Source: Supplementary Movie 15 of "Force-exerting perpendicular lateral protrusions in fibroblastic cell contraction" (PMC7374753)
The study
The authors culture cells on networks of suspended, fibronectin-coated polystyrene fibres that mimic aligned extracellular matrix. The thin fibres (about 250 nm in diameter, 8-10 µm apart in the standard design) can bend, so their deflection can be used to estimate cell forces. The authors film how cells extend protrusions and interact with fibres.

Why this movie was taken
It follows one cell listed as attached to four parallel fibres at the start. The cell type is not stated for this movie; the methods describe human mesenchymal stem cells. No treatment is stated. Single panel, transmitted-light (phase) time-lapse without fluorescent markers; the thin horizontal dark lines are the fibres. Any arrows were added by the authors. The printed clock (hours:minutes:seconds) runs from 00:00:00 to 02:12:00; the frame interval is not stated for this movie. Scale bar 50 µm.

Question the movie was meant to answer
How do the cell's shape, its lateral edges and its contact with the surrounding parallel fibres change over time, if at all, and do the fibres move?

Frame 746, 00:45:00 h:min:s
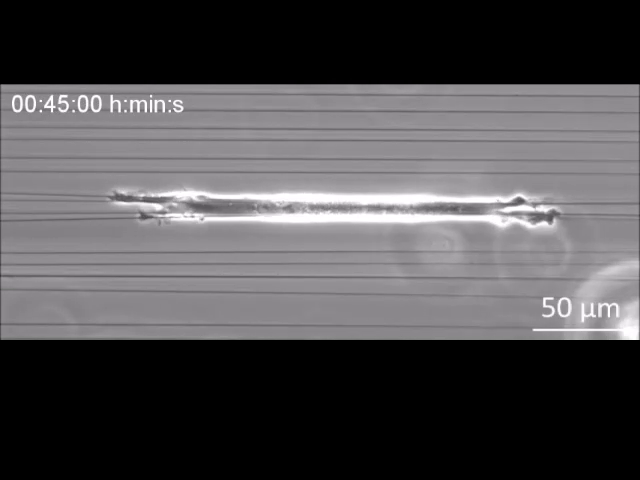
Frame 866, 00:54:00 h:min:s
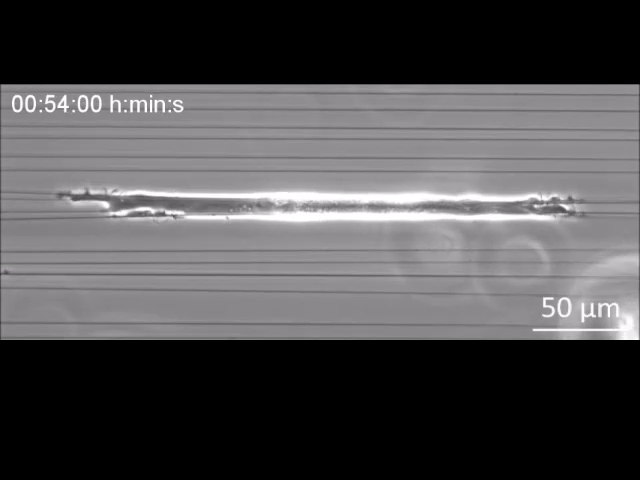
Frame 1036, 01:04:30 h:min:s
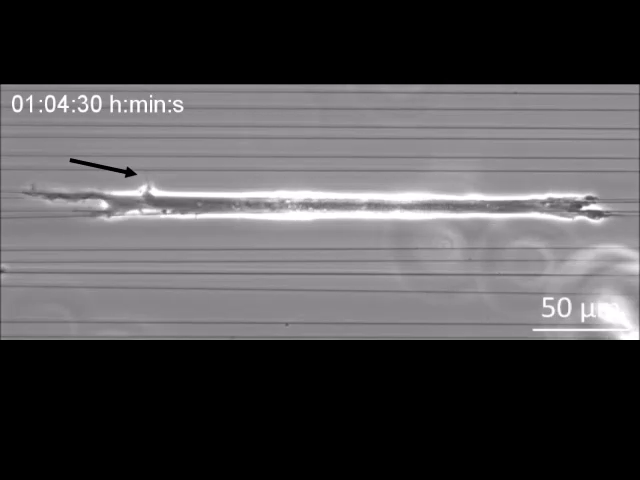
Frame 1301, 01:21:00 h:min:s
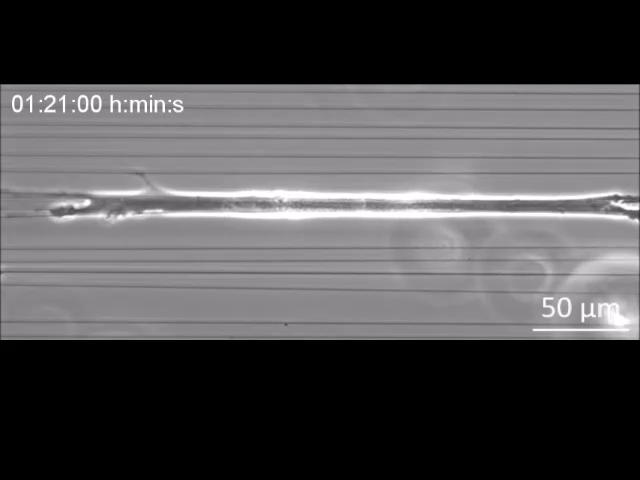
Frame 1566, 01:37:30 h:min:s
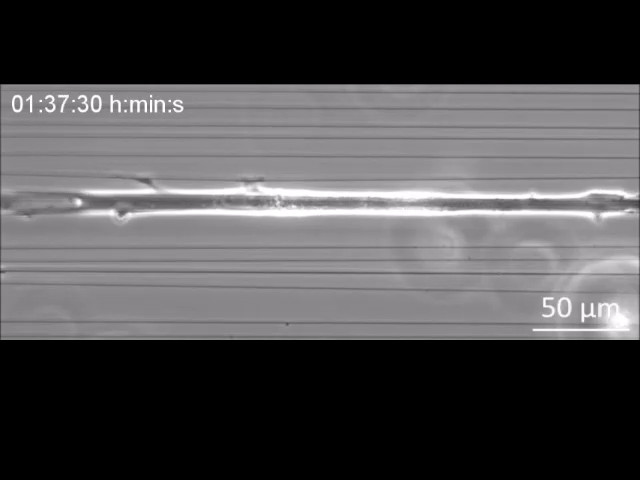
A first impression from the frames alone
The second bridge grows from the same spot as spikes that failed about half an hour earlier. Seen: a slanted spike stands at mid-flank at 01:00:00 and vanishes. By the notes another appears there at 01:18:00, and the thread that becomes the second bridge is there at 01:33:00. In the fixed close-up crop the 01:00:00 spike and the 01:33:00 thread lie within roughly 1-2 µm along the cell. The flank between events looks smooth. The first bridge likewise rises almost where the first stable protrusion sank back. Inference: failed probes may leave a local memory, such as a residual actin or polarity-protein cluster, a retained nanothread, or a fixed cortical site next to the body, so probing may not be random along the flank. Chance and a geometrically favoured place remain possible in one cell.

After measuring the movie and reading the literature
Failed side spikes and later bridge share site
In one stretched cell, two side spikes that vanished and the thread that later became a bridge to the next fibre (3 of 3 events on that middle stretch of flank) rose within about 2 µm of one spot, although material inside the cell slid about 10 µm past it in the meantime.

What cannot be tested comes first: this is one cell, three events, 90 s sampling and no marker. The comparison with many cells, and imaging of actin, membrane or adhesions, are not available, so cause and generality are open.

The observation holds. The cell lies along four fibres and sends thin spikes ("twines") towards the next one. On the middle upper flank a slanted spike stands at 0:58:30-1:00:00, another at 1:18:00, and the thread that becomes the second bridge at 1:33:00. Their bases lie within about 1.6 µm; drift is about 0.4 µm. A scan over x=178-508 found no other spike there between 0:54 and 1:31:30, and background at the site between events. The scan has a weakness: it scores the real 1:33 thread at only -3.7, below detection, so other faint threads may be missed. The residual test that does catch the thread barely registers the obvious 1:00 spike and wanders to -2.4 SD at 1:06-1:09. The bright halo is partly saturated.

New here: stripes inside the cell around the site slid about 10 µm outwards between the first spike and the thread, while the cell centre and site hardly moved. So the site does not travel with the granular cytoplasm or keep station with the body's end. Something fixed to the fibre, to adhesions, or to a pinned cortex fits; nothing of the kind is seen.

The third try may have succeeded because the first bridge had pulled the fibre closer: 11.2, 9.4, then 6.2 µm. That fits the paper's force-assisted spreading and needs no memory.

Against the reading: the quiet stretch was chosen after looking, and spikes occur at x about 168 and 534-600 on the same flank. Lower-flank sites show no clear return. Chance gives P about 0.0005-0.001 over the stretch but 0.007-0.02 in a 31 µm zone. The first bridge never clearly vanished, so is no second example. None of 3 inspected bridges in other movies shows vanish-and-return; HeLa has a lasting crest mark near its bridge. I favour a preferred site (55%); memory left by the failed probes is about 10%.

The source paper pools twine positions along the cell and in the parts I opened shows no revisits. The nearest paper opened describes repeated filopodial extension from adhesions at filopodium tips. What remains new is a single case of half-hour return to a fibre-fixed flank spot.

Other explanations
1. Chance within a broad favourable zone, 30%. FOR: 3 events, post-hoc choice, twines all along cells in Fig 5a, spikes elsewhere on the same flank outside the stretch. AGAINST: P 0.007-0.02 in a 31 µm zone; no other scan hit over x=178-508.
2. A thread retained throughout, swinging out of focus or lying under the halo, 15%. FOR: twines swing in 3D, halo saturated, residuals to -2.4 SD at 1:06-1:09. AGAINST: the site is at background in the slanted-line scan between events; spike 1 slants, spike 2 is upright.
3. Polarity or actin memory carried with the cytoplasm, under 5%. AGAINST: inner material moved about 10 µm, the site did not. A cortex pinned separately is not excluded.
4. Memory left by failed probes, about 10%. FOR: order of events only. AGAINST: a pre-existing site predicts the same.
5. Drift, splice or compression artefact, under 3%. AGAINST: drift about 0.4 µm; oriented dark spikes in successive real images.
Percentages overlap: 2 and 4 are versions of a favoured site.

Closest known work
PMC7374753 (source, opened): same twines; positions pooled, no revisits. PMC5651867 (opened, passages): vinculin, integrin and Arp2/3 gather at discrete leading-edge points before myosin X and a filopodium; after tip retraction a second extension starts from the adhesion at the filopodium tip, in a new direction. Same: an adhesion-marked point is re-used after retraction. Differs: tip not flank base, leading edge, 2 µm filopodia, no half-hour disappearance, no fibre bridge. By abstract opening only: PMC4167701, PMC4559444, PMC7511357, related to filopodia maturation or gap bridging. Left as new: one case of flank spikes vanishing and a bridge later forming at the same fibre-fixed spot.

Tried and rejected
Wrong-flank crops redone (HeLa a check, redone in 26). A check failed with a code error, rerun as 41. Vertical-line scan missed the 1:33 thread and was supplemented by the slanted scan, which still falls short of its cut for it. A dark bulge at x about 258 at 0:19:30 rejected as an earlier visit: just behind the advancing end, drift unknown. A halo swelling moving from x=238 to 245 at 0:39-0:43:30 is not at the site. Static mark at x about 272-275 and stripe at x about 278 (moved 5 px) lie about 10 µm away. No fibre defect seen at x=253 before the cell covered it. First bridge as a second example rejected.

